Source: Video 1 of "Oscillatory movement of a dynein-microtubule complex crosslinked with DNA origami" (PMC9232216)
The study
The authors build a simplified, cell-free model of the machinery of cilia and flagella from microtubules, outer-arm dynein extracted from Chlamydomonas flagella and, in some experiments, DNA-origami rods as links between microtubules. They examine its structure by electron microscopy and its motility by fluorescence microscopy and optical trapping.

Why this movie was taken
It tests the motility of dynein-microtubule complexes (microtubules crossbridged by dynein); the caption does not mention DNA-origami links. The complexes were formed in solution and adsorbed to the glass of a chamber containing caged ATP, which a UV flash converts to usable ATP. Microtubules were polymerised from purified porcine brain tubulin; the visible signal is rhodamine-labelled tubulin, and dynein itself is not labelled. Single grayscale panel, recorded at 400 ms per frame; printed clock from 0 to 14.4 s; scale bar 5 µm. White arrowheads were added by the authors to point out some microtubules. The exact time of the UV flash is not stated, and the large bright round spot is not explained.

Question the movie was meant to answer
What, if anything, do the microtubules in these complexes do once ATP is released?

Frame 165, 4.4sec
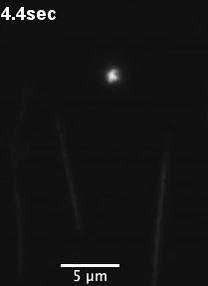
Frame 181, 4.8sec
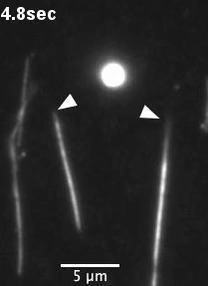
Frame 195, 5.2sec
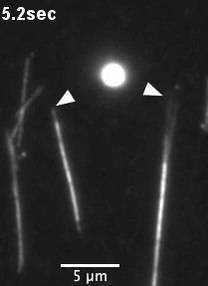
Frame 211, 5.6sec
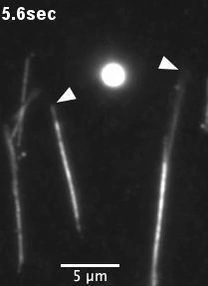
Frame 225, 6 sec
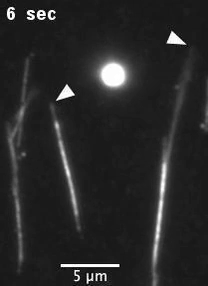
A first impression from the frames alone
One sliding microtubule reverses and returns toward its starting register. Seen: after the flash the lower edge and internal marks of the moving microtubule rise, pause near 6-6.4 s, then shift back down together by about 2 µm until about 9.2 s. The other two complexes keep extruding one way meanwhile. During the return, the sharp kink relaxes and opens into a loop. Known: a dynein array of one orientation should slide its partner in one direction only. Inference: either opposing dyneins alternate in a tug-of-war, or forward sliding loads the bent region like a spring that drives the return. The second option resembles half a cycle of slide, elastic load and recoil without nexin or a basal body. The slow start, the roughly 0.7 µm/s return and the lack of a later second cycle are unexplained.

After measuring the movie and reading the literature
One sliding microtubule reverses at near-constant speed
In one of three complexes in a movie captioned as one-way sliding, a microtubule moves up, stops, and travels about 2 µm back at a nearly steady speed, which fits opposing motors taking turns better than a bent filament springing back, although the motors themselves cannot be seen.

Untested first: dynein is unlabelled and microtubule polarity unknown, so no measurement here can identify the motor or partner that drives the return. There is one event, in 1 of 3 complexes in one movie, and no second movie of unlinked complexes.

What is seen is clear. After ATP release a microtubule in the lower stretch of the left complex slides up, slowing from 1.67 to 0.43 µm/s, stops near 6.0 s, and moves back 2.0 µm by about 9-10 s. Its marks behave as one pattern and static marks do not shift. The reader's distance and speed are right. Return 'toward its starting register' is likely but incomplete: matching with pre-flash images suggests a stop 0.9 µm short, though one of three windows gives an almost equal rival match.

The reader proposed opposing dyneins or recoil of a loaded bend. Recoil should slow as stored bending is spent. The return instead runs at about 0.73 µm/s and then stops; an exponential fits three times worse. When the bent region relaxes sideways between 7.2 and 7.6 s the speed is unchanged, and the reversal had already begun. These measurements disfavour a simple spring, but motor drag could mask one.

One part of my own reading failed. I first took the lower strut of the final loop as the moving microtubule's free tip. A direct test shows that strut to be static from 7.6 s while the lower marks still travel 12 px. A free tip past the kink is supported at 4.8-6.8 s, and later signal on the right strut fits it until 8.4 s but not at 8.8 s. The filament may have jumped sideways or broken there. The loop does have a gap, so it is not a single bowed filament.

Opposing dyneins remain the best inference, because most complexes contain both orientations and single-orientation arrays move one way. The opposing group may sit on another neighbour, since more than two microtubules are present in places.

The paper calls this movie unidirectional and says unlinked complexes do not oscillate, but writes 'mostly'. Its reversals are in linked complexes, up to about 200 nm in traces I saw. Linked complexes on glass, 3 of 3 measured, do not slide. Retraction of extruded fibres without bending is known in sperm models.

This is one exception to a caption, not half a beat cycle. A count of reversals in the authors' 94 sliding records, with polarity-marked pairs, would settle it.

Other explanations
1) Recoil of an elastically loaded bend (reader's second option). For: forward movement decelerates beside a kink and the bend later relaxes; upper end not fully traced. Against: exponential fits worse (86 vs 28 nm), no speed change on relaxation, apparently free tip at 5.2-6.4 s, stop about 0.9 µm short of the inferred start. Velocity-limited dynein drag could hide a decay. About 15%.

2) Handover between partners: upper filament pulls up, lower glass-bound filament pulls down. For: more than two filaments in places (about 500 against 220 intensity units for a single end); arc lost at 7.2-7.6 s. Against: reversal precedes that loss. A form of the best explanation; about 35%.

3) Different microtubules move up and down, or the filament breaks midway. For: static strut left behind, lateral jump at 7.2-7.6 s, tip mismatch at 8.8 s. Against: one lower pattern fits both phases and the turn at 6.0-6.4 s precedes any break. About 8%.

4) Flow, diffusion or drag by a neighbour after release. Against: steady directed 0.73 µm/s. About 10%. ATP loss does not explain the stop: the middle complex moves until about 12 s.

5) Stage drift: excluded by static marks; under 1%.

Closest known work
Nearest opened: PMC9232216 (source). Same material and same proposed mechanism of opposing dynein groups; its reversals are of tens to hundreds of nm and are reported with DNA links. Left as new: one undescribed reversal of about 2 µm without links.

PMC4749303 (opened, passages; Ishijima 2016): doublet fibres extruded from bull sperm models spontaneously retract and cycle, usually over 100 cycles, with no bending needed. Same: sliding out and back without bending. Differs: native axonemes, sustained cycles.

PMC3762337 (opened, passages): cytoplasmic dynein slides antiparallel microtubules and single motors reverse in overlaps. Differs: the motor reverses, not a microtubule over micrometres.

PMC11496786 (opened, passages): extrusion from Chlamydomonas outer-arm dynein bundles; no reversal in passages returned.

PMC10662051 (abstract only): vesicles with dynein and kinesin reverse without regulators. PMC8728166 (abstract only): theory of two clamped filaments.

Aoyama and Kamiya 2005, Brokaw 2009, Shingyoji 1998 and 2015: known only from the source's Discussion.

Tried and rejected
My own first claim that the lower strut is the moving microtubule's tip (static from 7.6 s). Whole-complex drift. Exponential recoil. Loop as one continuous bowed filament (gap). ATP exhaustion as cause of the stop. Position during the flash (4.4 s image too dim). Three trackers that failed. First micrometre scale. Counting filaments precisely by intensity: single end about 220 units, y 212-226 about 500 after and 790 before the flash, too coarse to assign partners.

